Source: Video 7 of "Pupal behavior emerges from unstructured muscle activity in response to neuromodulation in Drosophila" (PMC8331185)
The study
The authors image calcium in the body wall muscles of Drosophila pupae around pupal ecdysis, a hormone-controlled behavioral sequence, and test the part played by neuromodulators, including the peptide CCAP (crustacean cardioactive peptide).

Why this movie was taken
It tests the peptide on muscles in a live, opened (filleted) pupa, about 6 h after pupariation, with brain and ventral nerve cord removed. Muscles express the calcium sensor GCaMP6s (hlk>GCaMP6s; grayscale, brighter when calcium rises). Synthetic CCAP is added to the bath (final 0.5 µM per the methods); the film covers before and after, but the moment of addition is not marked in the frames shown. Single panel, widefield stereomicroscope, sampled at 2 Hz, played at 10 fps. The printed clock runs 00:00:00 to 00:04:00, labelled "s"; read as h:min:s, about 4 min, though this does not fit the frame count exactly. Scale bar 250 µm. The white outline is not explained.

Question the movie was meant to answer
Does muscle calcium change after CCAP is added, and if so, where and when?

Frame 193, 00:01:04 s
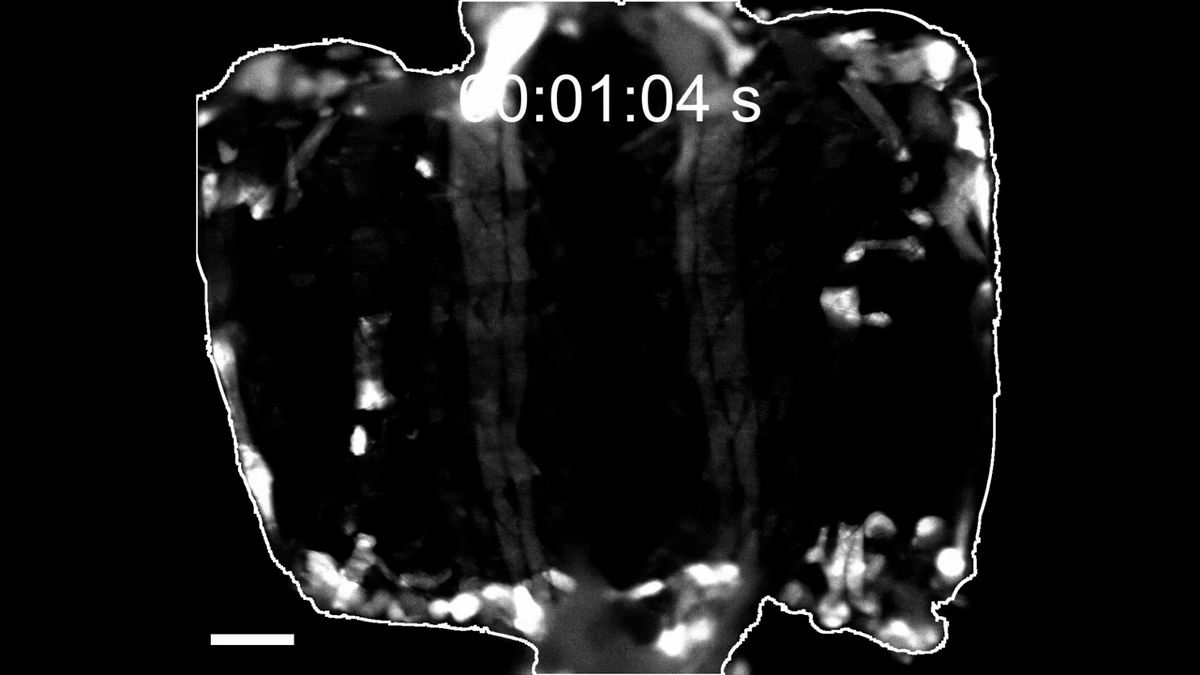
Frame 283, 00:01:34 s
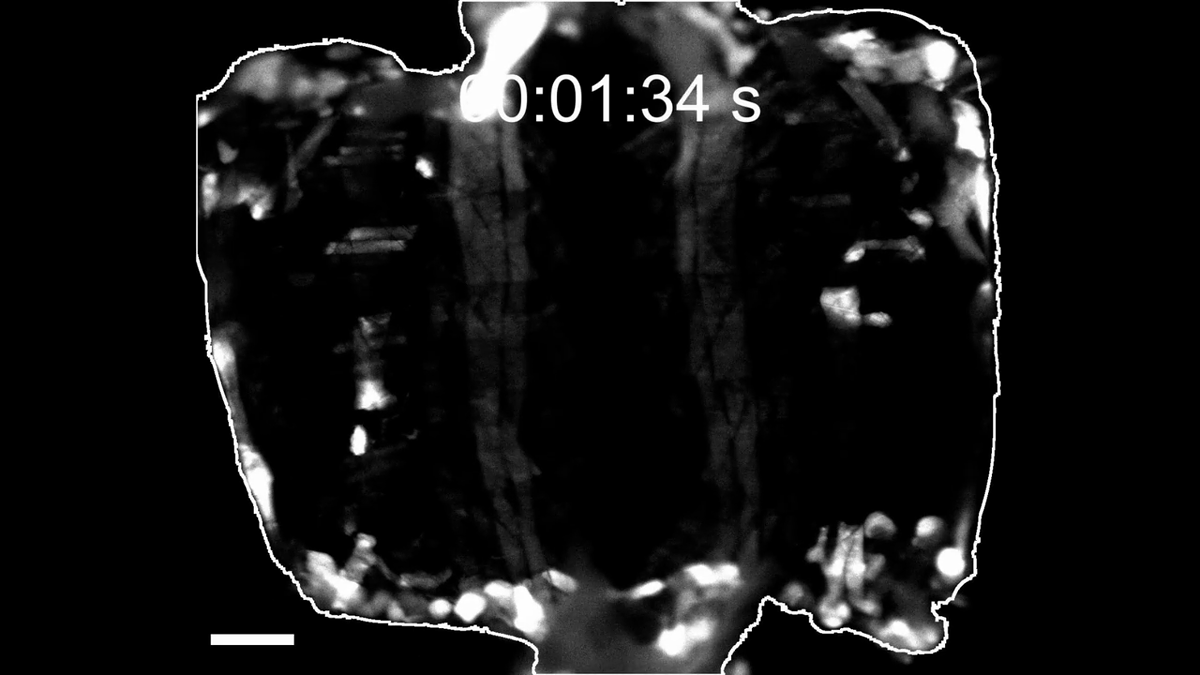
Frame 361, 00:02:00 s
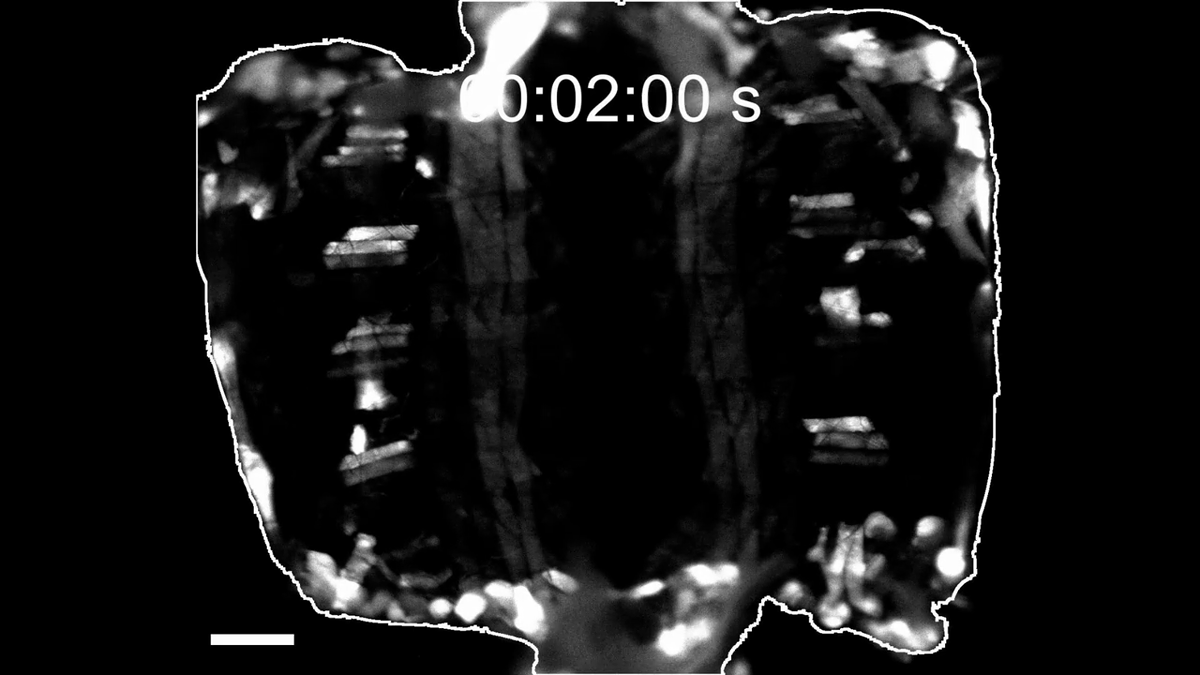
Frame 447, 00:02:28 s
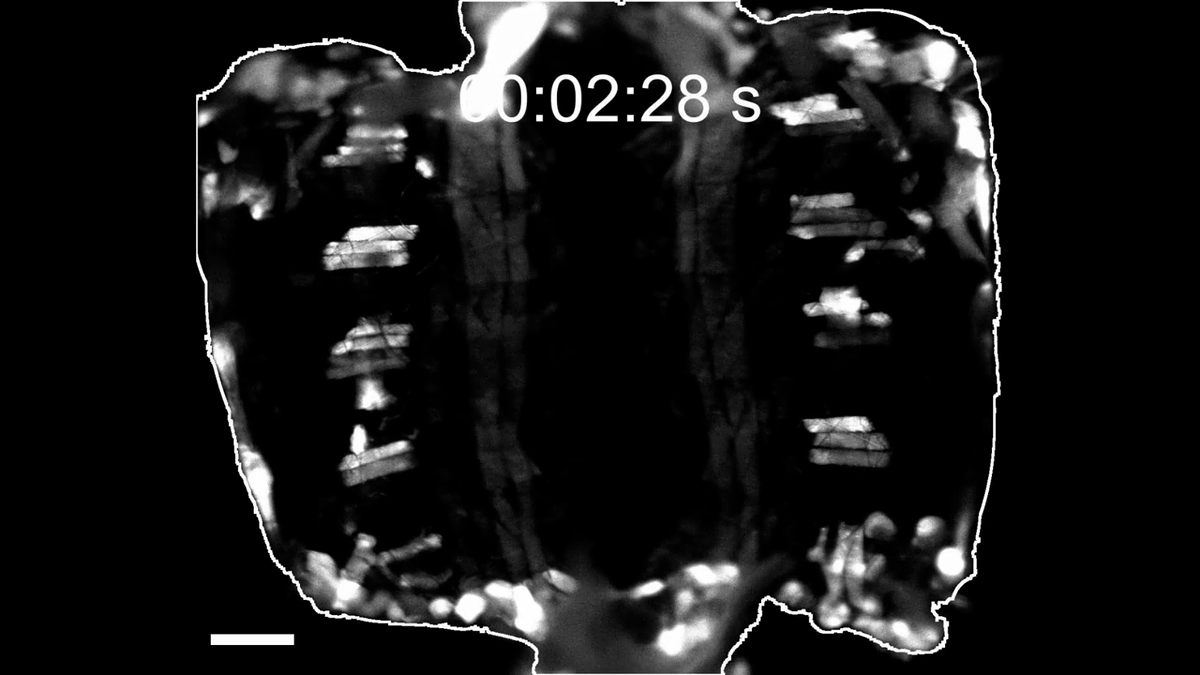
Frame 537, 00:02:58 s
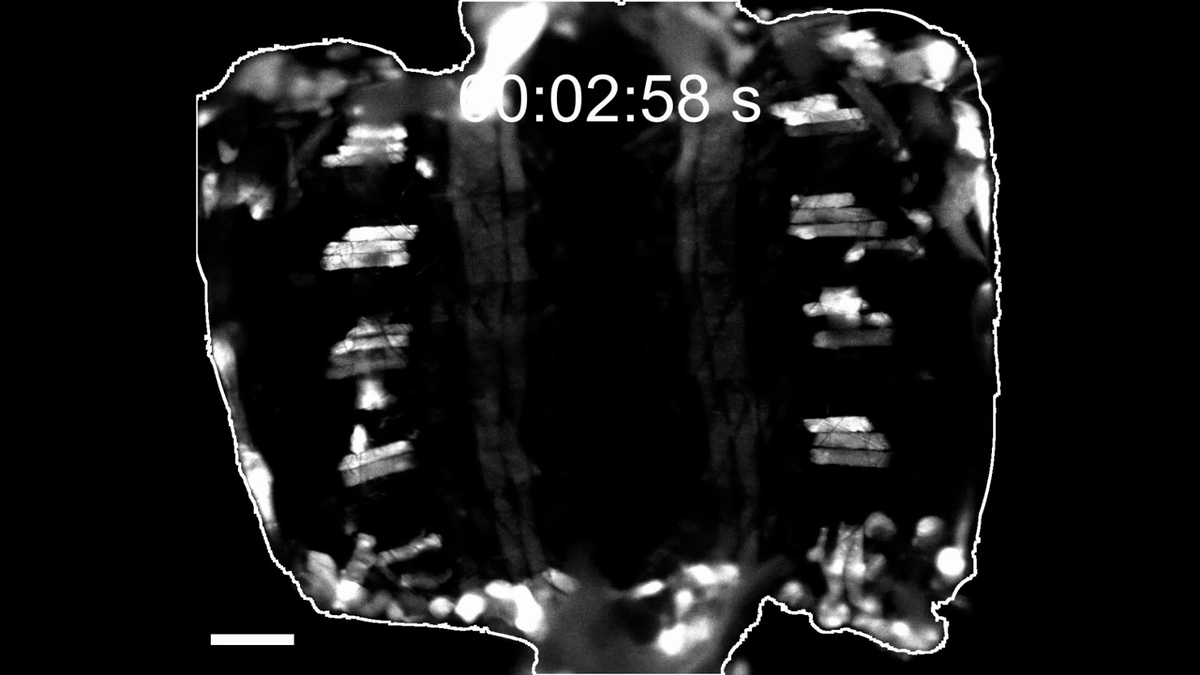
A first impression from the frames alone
Bath CCAP is followed by a muscle-class-selective calcium rise without the CNS. Seen: transverse fibers go from near-dark to bright GCaMP6s signal from about 1:06 and stay high on average to 4:00. The longitudinal columns share the same bath and sensor but stay dim and fade slowly. With brain and nerve cord removed, the selectivity must be peripheral. Inference: CCAP receptor or excitability differs between muscle classes, or between the cut motor terminals that serve them. This would let one circulating peptide choose a muscle set. The study's design anticipates a CCAP effect, but the sharp silence of the longitudinal set and the site of action are not explained by the background.

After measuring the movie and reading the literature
Ecdysis peptide switches on flank muscles directly
In one opened fly pupa without brain or nerve cord, adding the ecdysis peptide CCAP is followed by a lasting calcium rise in the short transverse muscles of both flanks but in none of the measured stretches of the long muscles beside the midline, as the paper already reports for the flank muscles and explains by their CCAP receptors.

What could not be tested comes first. No vehicle film of a fillet is supplied, so the film alone cannot show that CCAP, rather than adding fluid, is the cause. I found no receptor knockdown in the paper and no check that the longitudinal muscles of this fillet could still respond.

The observation itself holds, in one pupa. Along both longitudinal columns, 0 of 42 tiles chosen before the response rose by more than 15 grey levels, and all 42 dimmed. The same measure found the response in 25 of 48 left and 20 of 48 right flank tiles, the others including the gaps between muscle groups. The 22 fibres I traced, picked because they brighten, took at least about 57 seconds after addition to begin and kept a median 96% of their peak rise to the end. Groups do not fluctuate together, so lamp and display gain are not the cause.

The columns do not simply fade. Their mid and lower stretches double in brightness as fluid is added, while focus and objects shift, and then decline. My column baseline starts after that step, so a quick early response there is unlikely but not excluded. A small lateral object outside the triplets also brightened briefly and remains unidentified.

The paper already gives the explanation. Among the muscles listed, CCAP receptor is marked only in the transverse M21-23 group; the motor neurons to these muscles lack it, and those to dorsal and several ventral muscles have it. A site in cut motor terminals would predict nearly the opposite. Vehicle leaves the mean trace flat and calcium-free medium removes the response in 7-10 pupae, although the plotted vehicle peak is about 3.7 rather than zero. The authors conclude that CCAP modulates these muscles directly. The reader's receptor-by-muscle-class inference is thus supported by correlation and controls; the motor-terminal alternative is unlikely but not excluded. Intact pupae show calcium signals in M3 and M13, so the sensor can report from longitudinal muscles.

I looked for something beyond the paper in the order of fibres. The uppermost fibre of each group is first to half-maximum in 8 of 8 groups, but only 4-7 of 8 by fixed levels and 5 of 8 at 10% of maximum. That is at best a difference in time course, not an established onset order.

Verdict: real, and in the source paper with its main controls; low interest as a discovery.

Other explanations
1. Cut motor terminals (0.07). For: they remain on the muscle; no blocker test found. Against: SNa motor neurons are CCAP-R negative, and dorsal, M13, M28 and M15 motor neurons are positive, opposite to a terminal site.
2. Vehicle, mechanical or dissection response (0.04). For: addition disturbs the image at frames 69-103; nonzero vehicle peak. Against: rise delayed about 57 s or more, sustained; vehicle mean flat.
3. Longitudinal fibres unresponsive for poor health, so their silence says little about CCAP (0.15; can coexist with the main explanation). For: no competence test in fillets. Against: M3 and M13 give swing signals in an intact animal (Fig 4C), which shows the sensor works in that class, not that these fibres are healthy.
4. Fast early CCAP response in the columns at addition (0.07; can coexist). For: roughly twofold step, frames 69-101. Against: coincides with focus and background change.
5. Display artefact (below 0.02). Clipping exaggerates contrast, but rises differ in time and share no common signal between groups.

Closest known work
PMC8331185 (source; opened): nearest. Same experiment, same claim for M21-23, receptor map, vehicle and calcium-free controls. Left over: a per-tile measure of longitudinal silence (0 of 42, one pupa), a visual control rather than a new finding.
PMC5720592 (Diao 2017; opened at passages): CCAP-R driver lines and central targets; no peptide-on-muscle test in the passages read.
PMC12393706 (opened at passages): cites the source, maps EHR in CCAP-R neurons; no muscle test seen.
PMC8716061 (opened; only a reference-list match): CCAP neuron and motoneuron activity, by abstract.
PMC5158135 (opened; no match for CCAP-R or muscle).
PMC7235380 (abstract only): FMRFamide-like peptides on visceral muscle of beetles.

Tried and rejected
Firm claim of an onset order within each group: withdrawn, it depends on the threshold. My earlier permutation p of 0.0002 applies to the half-maximum measure alone and was calculated after I had seen the pattern. In the five groups that I judged free of debris and haze, the uppermost fibre was first in 3 of 5 (10%), 4 of 5 (25%), 5 of 5 (50% and 75%), and 3-4 of 5 at fixed levels.
Global gain or lamp change: rejected (correlation about 0 between groups).
Saturation as the cause of the plateau: rejected.
Repeat in other movies: no peptide application in videos 2 and 6.
First segmentation script failed, redone.
Real time unsettled: 721 frames at 2 Hz would be 360 s, not the printed 240 s; all times are clock times.

